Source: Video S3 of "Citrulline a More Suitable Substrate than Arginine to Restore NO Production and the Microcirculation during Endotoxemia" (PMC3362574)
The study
The authors give mice a prolonged intravenous endotoxin (LPS) infusion, add an amino acid (L-citrulline, L-arginine, or L-alanine as isonitrogenous control) during the last hours, and examine small-vessel perfusion in the gut, amino-acid levels and nitric oxide production.

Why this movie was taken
It is the representative recording for the LPS plus L-arginine group; companion videos show the other groups. A male C57/Bl6 mouse received LPS (0.4 µg per g body weight per h) for 18 h, with L-arginine (6.25 mg per h) in the last 6 h. It was then anaesthetised, and a segment of jejunum was brought out and cut open lengthwise to view the mucosa and its villi with a sidestream dark-field (SDF) imager held in a stand. Single greyscale panel, no fluorescent marker; in SDF imaging red blood cells look dark because haemoglobin absorbs the light. 82 frames; frame interval and scale bar are not given.

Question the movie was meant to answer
In an LPS-infused mouse given L-arginine, which vessels of the jejunal villi, small or large, carry moving blood, and how does it flow?

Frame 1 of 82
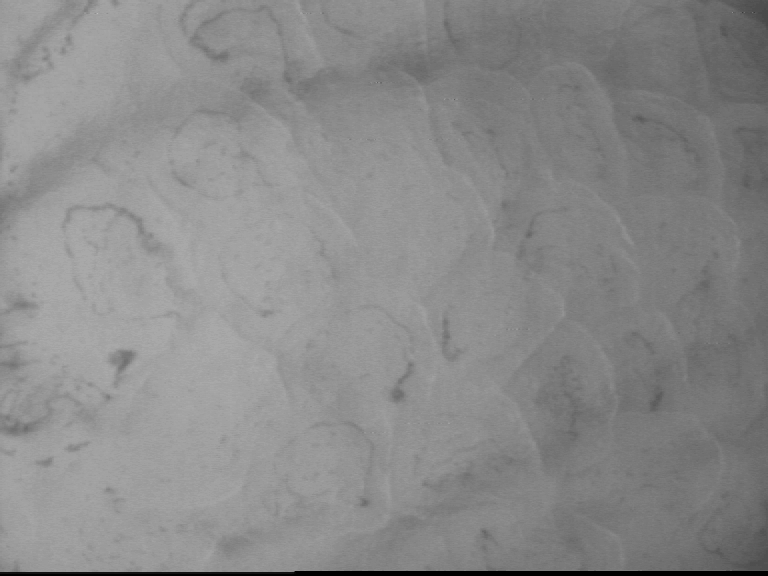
The jejunal mucosa faces us as overlapping villi, each a fold of absorptive epithelium around a vascular core. In the normal mouse villus, an arteriole carries blood toward the tip and feeds a dense capillary mesh just under the epithelium, which drains into venules; this supplies oxygen and carries absorbed nutrients away. Endotoxin is known to disturb this bed through endothelial injury, leukocyte and red-cell plugging and misplaced nitric oxide production. L-arginine is the substrate for nitric oxide synthases but also for arginase, so whether extra arginine reopens the smallest vessels is the question here.

At this moment red cells fill the villi sparsely and unevenly. Several villi hold a single dark arc following the margin, probably a larger marginal vessel or a stretch of it, while their interiors show only faint specks or short fragments instead of a continuous mesh. Some arcs end in dense knots, which could be pooled red cells or a vessel turning down into the villus. Other villi look almost bloodless. Because only haemoglobin gives contrast, pale capillaries may be closed, carry plasma alone, or lie out of focus. One still frame cannot tell moving from stagnant blood; the following frames must.

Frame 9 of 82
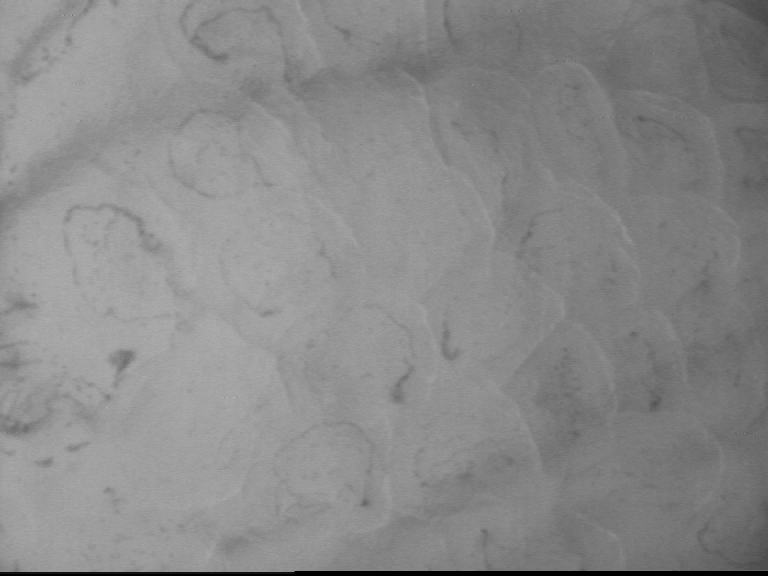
Blood is moving through many of these villi as broken files of red cells, and its direction can be followed because the same clumps and gaps reappear a little farther along the same vessel. In the left-hand villus, cells come in along the base, pass the lower corner, climb the outer limb, cross the top and descend the right arc toward the dense right limb. In the upper-left villus they arrive through the limb next to the neighbouring villus, rise along the upper right side of the ring and run over its top and down its left side, while some turn into the interior more slowly. Gaps between cells probably hold plasma, so an interrupted vessel need not be closed.

Single cells also climb an inner branch of the left-hand villus, so some capillaries are open. Many fine specks in other villi keep their places and are not passing red cells.

In the central villi, cells only creep toward the dense knot and the neighbouring comma-shaped segment, so these dark ends are probably outflow vessels turning into depth. The patches at the left edge hardly change, which fits pooled or escaped blood. Any effect of arginine needs the companion groups.

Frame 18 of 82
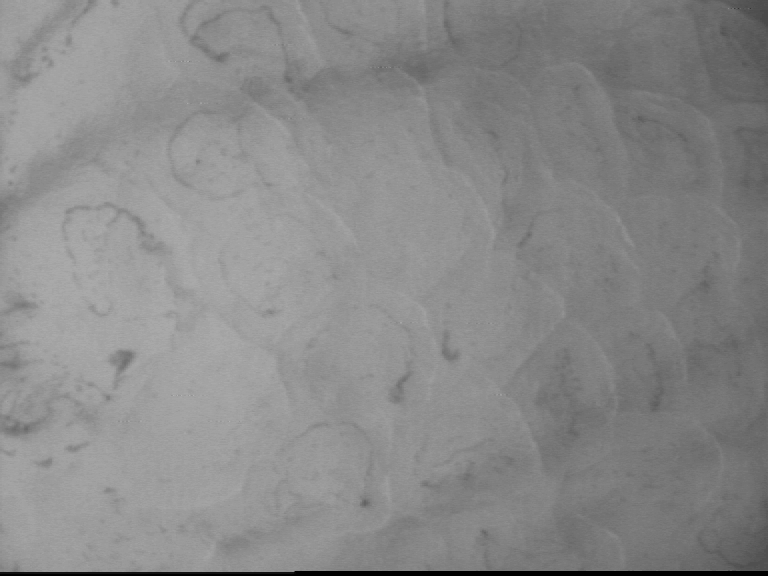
Red cells keep passing through the marginal vessels, but toward the end of this interval flow slows in several villi together. The files approaching the central knot and the comma-shaped segment, which had been creeping, almost stop by frame 18, and the left-hand villus and the upper-left ring begin to slow too. Their vessels keep their courses, so a drop in local driving pressure or a rise in resistance upstream is likelier than separate plugs, though nothing here shows which.

In the left-hand villus the line across the base disappears because a plasma gap moves along it toward the outer limb, leaving a small hook of cells ahead of the gap. In the upper-left villus the rim forms a more evenly filled ring, and cells in the interior path gather into one dark dot where that path bends. Toward the right, dots in one villus merge into a nearly continuous streak.

The comma-shaped segment shortens as its upper limb loses cells and its lower end darkens, so the column moves downward before it stalls. The knot beside it changes little. The capillary mesh inside most villi still receives few or no visible cells.

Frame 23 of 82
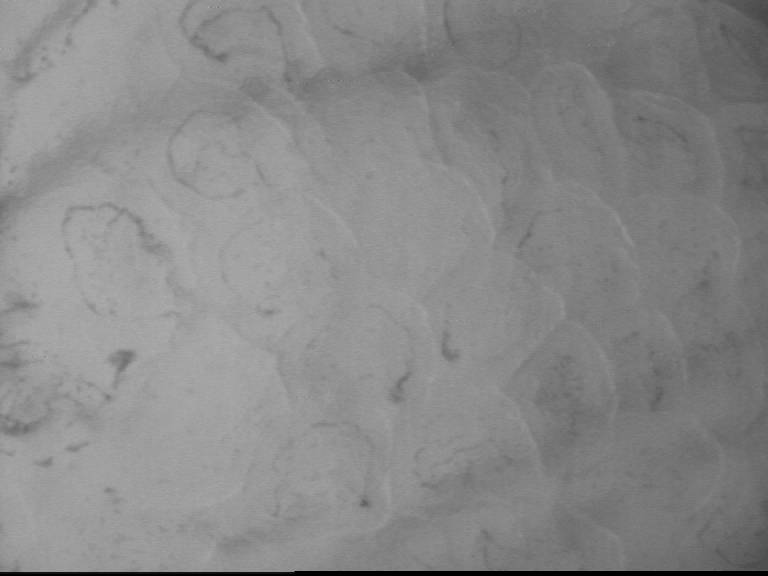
Blood is now nearly standing in part of the field while it continues elsewhere. The files leading to the central knot and to the comma-shaped segment stay almost in place, which is why both look unchanged, and cells in the left-hand villus are also slower than before. The upper-left ring slows more mildly. The loop of the villus below the central one and the loop beside it to the right keep running, so the slowing is regional and does not involve every villus.

In the upper-left villus the dark dot holds its place for several frames, then fades as a short curved segment fills in the interior. Cells probably pause at this bend and then move on, through a capillary that stays open and receives cells intermittently.

In the left-hand villus the basal hook breaks into fragments as cells leave it up the outer limb, while new cells restore a faint line across the base. The right arc stays filled. Red cells thus still enter small vessels in a few villi, but in separate groups, and no villus gains a continuous mesh.

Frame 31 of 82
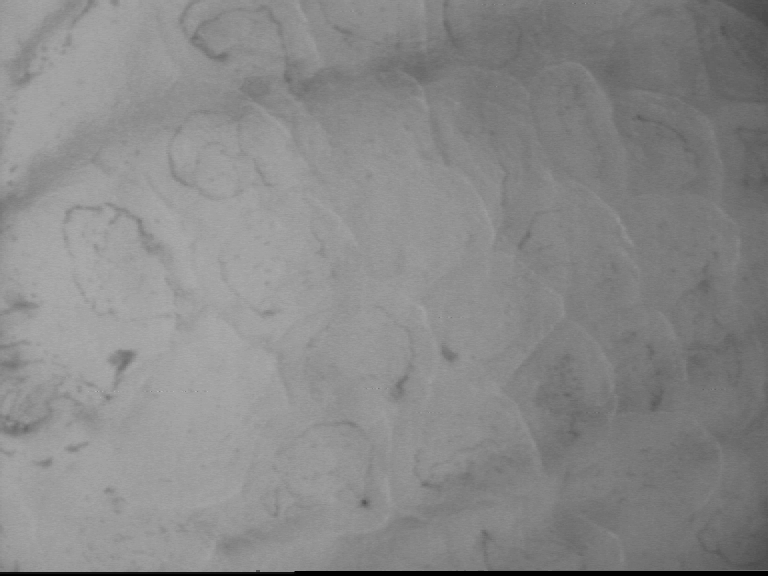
Stalled blood starts moving again in several villi at once. Around frames 28 to 30 the red-cell files in the central villus, in the comma-shaped segment, in the arc leading to the knot and in the thin vertical vessel right of centre all jump forward together. Their common timing suggests a shared upstream change, such as recovering arteriolar inflow, or pressure released by breathing or gut-wall movement; the tissue itself barely shifts.

The comma-shaped segment shows the result most clearly. Its upper limb stays filled until the restart, then empties within a few frames as the column slides down, leaving the dense lower end. Cells farther back in the same loop move the same way, so red cells drain through this end into depth and a plasma stretch follows them. The nearby knot starts to pale.

Elsewhere, trains of cells reach the basal dash of the loop between the left-hand and central villi along its left side. The vertical vessel becomes more continuous as cells advance through it. The left-hand villus again loses its basal line as another plasma gap enters. The upper-left interior segment breaks into fragments, and most capillary beds remain without visible red cells.

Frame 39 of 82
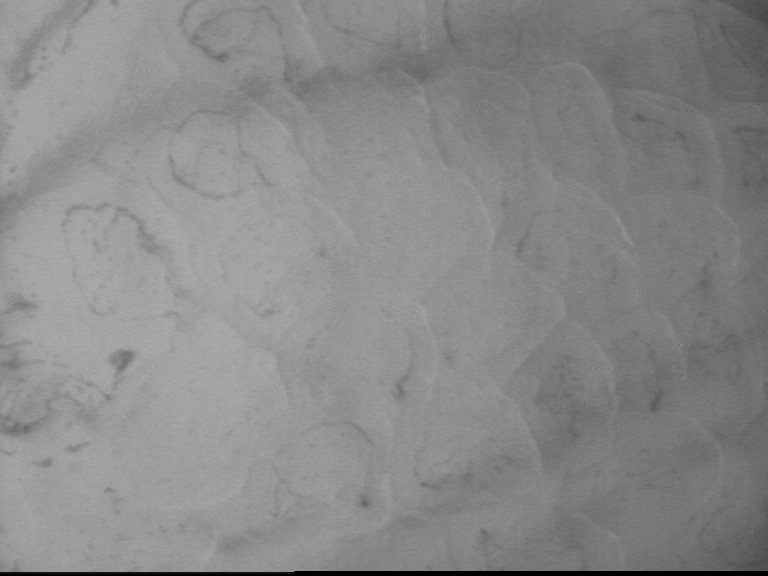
The restarted flow carries most red cells out of the comma-shaped segment and then begins to slow again. Its dense lower end shrinks step by step to a faint smudge, while behind it the same loop carries only single, widely spaced cells. The vessel is therefore still open but poorly supplied with red cells. The nearby knot also loses about a quarter of its darkness, as the arc feeding it delivers fewer cells, and since other vessels keep their contrast this is unlikely to be a loss of focus.

The thin vertical vessel right of centre empties downward as its column moves on, and the loop between the left-hand and central villi loses its side and base between two trains, leaving the dash. Meanwhile new cells restore the left-hand villus's basal line, and cells from the feeding limb again trace a curved path inside the upper-left ring.

Filling thus differs between villi because each loop is at a different point in its sequence of trains and plasma gaps. This does not exclude a shared pulse: the restart just seen in several central and right-hand villi was common to them, whereas the loops below were little affected. The capillary mesh remains sparsely supplied.

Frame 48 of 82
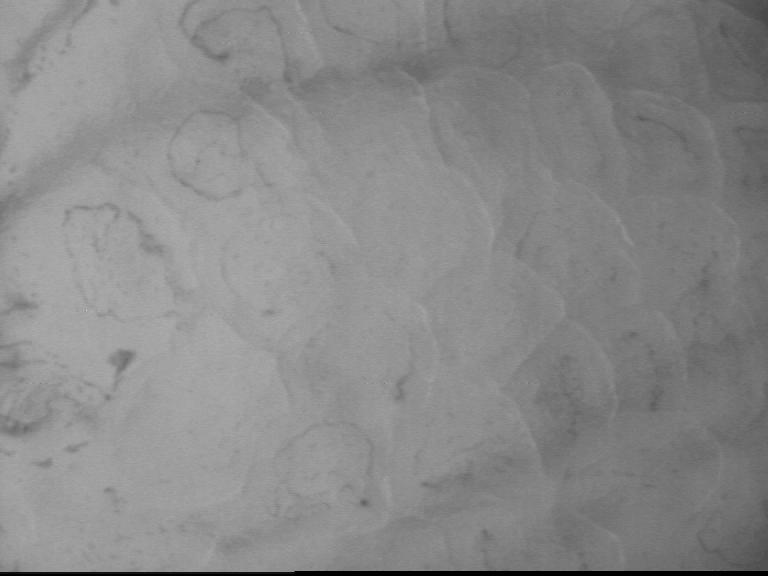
Red cells in the left-hand villus rise through an inward branch and join the marginal stream at the top. Cells climbing the outer limb and those from this branch converge at the bend and pass together toward the dense right limb. From about frame 44 a gap appears just beyond the bend and moves slowly down the arc through the end of the interval, so it is a travelling plasma gap. The inward branch acts here as a tributary, so the gap does not come from cells dividing unevenly. The basal line stays filled and continues to supply the villus.

Other marginal vessels receive new trains. The loop between the left-hand and central villi refills along its sides as fast-moving cells run around it toward the dash. In the villus below the central one, a dense train passes over the top and down the limb toward its dark dot, and dots in the upper-right villus join into a streak.

The last smudge of the comma-shaped segment disappears, although single cells still cross its loop. Inside the upper-left ring, cells enter from the feeding limb as dots and short segments and travel more slowly than those on the rim. Capillary supply remains sparse and intermittent.

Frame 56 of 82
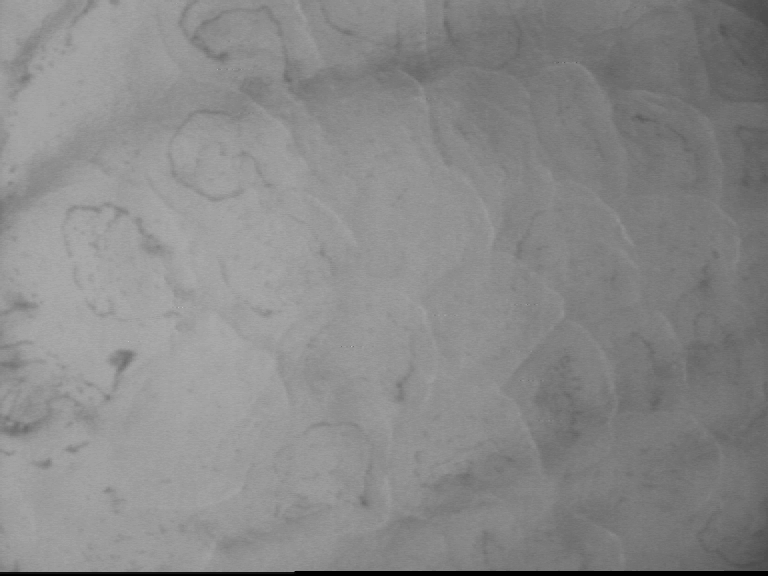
The upper-left villus is receiving red cells in successive trains through one limb, beside the neighbouring villus. The train that had filled the right side of the ring moves on over the top, so that side pales. The next train then fills the feeding limb and reaches the fork, where some cells continue up the ring and others enter the curved interior path. The apparent change of route is therefore mainly the passage of one train and the arrival of another. Cells on the interior branch advance at roughly a third of the speed of those entering the ring, so this small vessel is open but receives slow, scattered flow.

In the left-hand villus the plasma gap moves farther down the right arc and narrows as cells follow from the bend. The inward branch, which feeds into that bend, becomes more broken, and the basal line thins toward its hook as fewer cells arrive.

Below the central villus, red cells fill the limb running down to the dark dot as the opposite side fades, again because trains move along the loop. Single cells still cross the loop that held the comma-shaped column, but ever more slowly. Marginal vessels remain the steadier carriers, and no full capillary mesh appears.

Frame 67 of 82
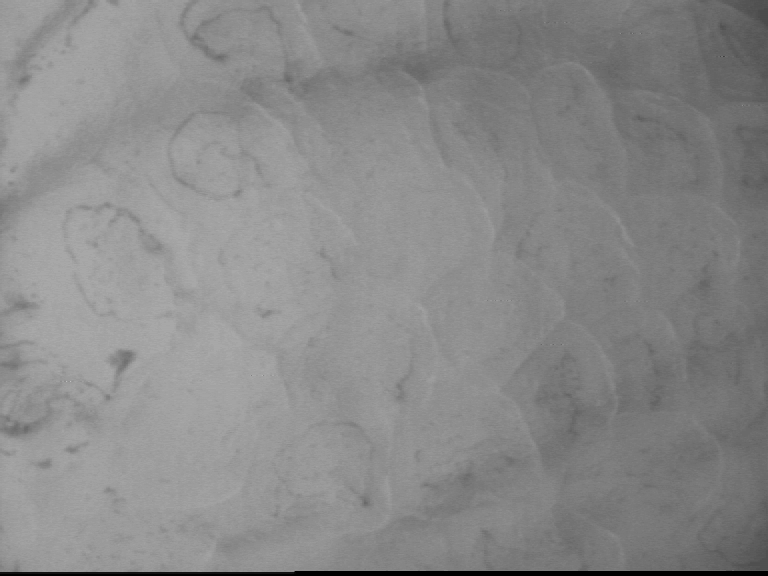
Red cells now climb the left-hand villus's outer limb in an almost continuous file. They enter along the base, turn at the hook and move up to the top; separate fragments join about midway through the interval, and only small gaps return by the end. The hook is therefore the lower corner of this marginal vessel. In the interior, single cells move through fine branches, and at one fork in the small loop near the base some go one way and some the other. This directly shows perfused capillaries, though with very few red cells. The plasma gap in the right arc narrows and then reaches the edge of the dense right limb, which has begun to pale.

In the upper-left villus a dense new train fills the feeding limb, while the interior path alternates between dots and a curve as cells enter it. In the loop between the left-hand and central villi, a train passes down to the basal dash and leaves the sides clear.

Below the central villus, cells run down the limb into the dark dot, while others leave it along a short oblique segment. The dot is probably a sharp bend, a junction, or two vessels crossing in depth. Cells approaching the central knot now barely move. No continuous capillary mesh appears.

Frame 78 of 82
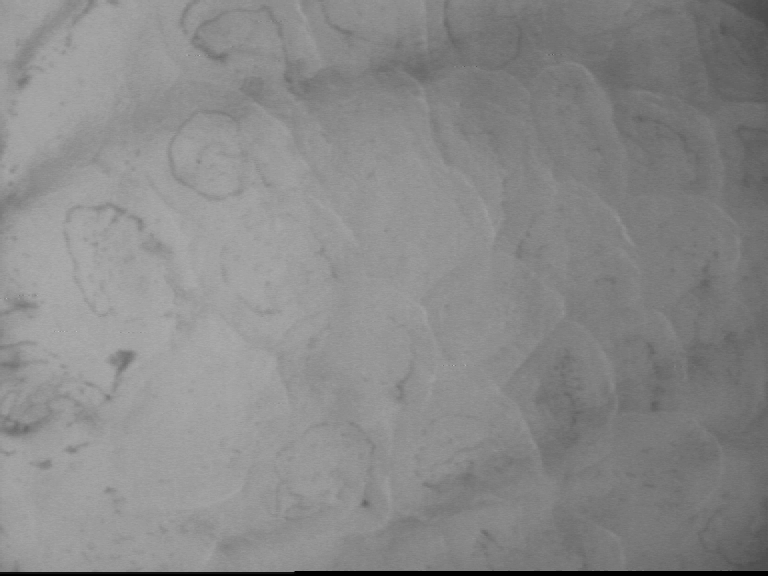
The dense train in the upper-left villus now passes the fork. Cells leave the feeding limb, darken the right side of the ring from about midway through the interval and nearly close the circle, while the limb behind them fades. This is the train moving downstream along one route, with a slower side stream into the interior, and not a switch from one route to the other.

In the left-hand villus the outer limb stays filled from the hook upward. The plasma gap that had travelled down the right arc widens as it enters the dense right limb, and a second small gap forms at the bend behind it. The dense limb looks paler as it receives this more dilute blood. In the loop between this villus and the central one, another train comes down the left side to the base, drawing the dash out into a curve.

Flow has almost stopped in the arc leading to the central knot and is very slow in the nearby loop that once held the comma-shaped column, whereas neighbouring loops still carry cells many times faster. In the lower villus right of centre, cells move along the vertical vessel, but the short rungs beside it keep their places, so they give no evidence of capillary flow. Other interiors remain sparsely supplied.

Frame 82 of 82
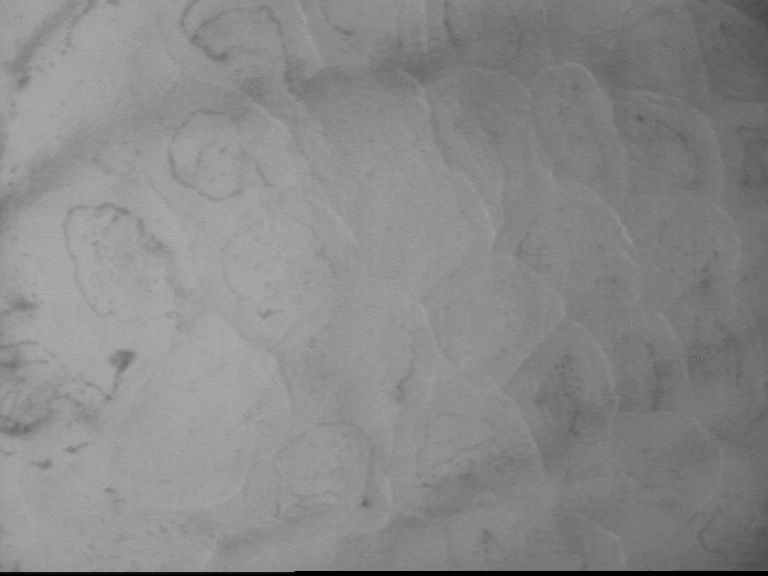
The upper-left villus receives another train as the last one moves on. The right side of the ring pales while its cells pass over the top, the limb beside the neighbouring villus darkens again, and a compact group of cells enters the interior as a short curve with a dark dot. One feeding limb thus continues to supply both the ring and a slower interior branch.

In the left-hand villus the right arc reaches close to the dense limb but the plasma gap between them remains, and the second gap at the bend widens. The basal curve of the loop beside it shrinks back to a dash as cells leave. The rungs in the lower villus right of centre persist unchanged.

Across the movie, then, marginal vessels carry red cells in trains that keep a fixed direction, while small interior vessels in only a few villi carry slow, scattered cells, and none forms a continuous mesh. Speeds differ more than tenfold between neighbouring villi and fall almost to nothing in some. Absolute speed is unknown without a frame interval and scale, and arginine's effect cannot be judged from this recording alone.

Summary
A villus normally receives arterial blood that spreads through a subepithelial capillary mesh and drains into venules, delivering oxygen and removing absorbed nutrients. Here the marginal vessels keep their courses throughout frames 1–82, and red cells run along them in broken trains separated by probable plasma gaps. Only a few villi show moving cells in small interior branches, and no continuous mesh appears in any villus.

Direction is readable because clumps and gaps can be followed. In the left-hand villus, cells enter along the base, climb the outer limb and an inward branch, join at the top and pass down the right arc into a dense limb; one plasma gap takes frames 44–78 to travel from bend to limb. In the upper-left villus, one feeding limb sends trains up the right side and around the ring, and a slower stream into the interior. Several villi slow together at frames 18–28 and restart around frame 29, when the comma-shaped column beside the central villus drains downward. It is not replaced, although single cells still cross that loop. The central knot loses about half its darkness as its arc slows almost to a stop by frame 78.

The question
Largely answered for this animal. Larger marginal vessels carry most of the moving blood, in one direction but as intermittent trains (frames 23, 39, 67 and 82). Small vessels carry slow, scattered single cells, clearest inside the left-hand and upper-left villi (frames 9, 56 and 67). Speeds differ more than tenfold between neighbouring villi, so perfusion is uneven.

Speed is only relative, because the frame interval and scale are unknown. Cells run toward dense ends that turn into depth, so these are probably outflow vessels, but vessel type is unproven. Pale capillaries could carry plasma or lie out of focus. In the companion control and LPS plus citrulline recordings, the loops and several interior branches look more continuously filled, but one recording per group cannot establish an effect of arginine. In a related model with arginase-induced arginine loss, citrulline but not arginine improved jejunal perfusion (PMC4516994).

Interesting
1. Flow slows in several villi together and restarts within a few frames (frames 18–31), while the loops below the central villus continue. Shared timing is clear; its cause is not. Arteriolar vasomotion, breathing or a gut-wall contraction could explain it. Recording breathing and arterial pressure with the video, and imaging the submucosal feeding arterioles, would separate these.

2. The comma-shaped column drains and is not replaced, and the neighbouring arc slows almost to a stop (frames 29–82). Falling upstream supply, plugging or raised outflow pressure could do this. The slowing is well supported, its cause is not. A plasma tracer with labelled leukocytes and platelets would test plugging, and a local vasodilator would test constriction.

3. Dense patches at the left edge hardly change, unlike nearby vessels. They could be stagnant or escaped blood, from endotoxin injury or from cutting the gut open. Persistence is clear, origin uncertain. Histology with endothelial and red-cell staining, plus opened gut from mice without LPS, would help.

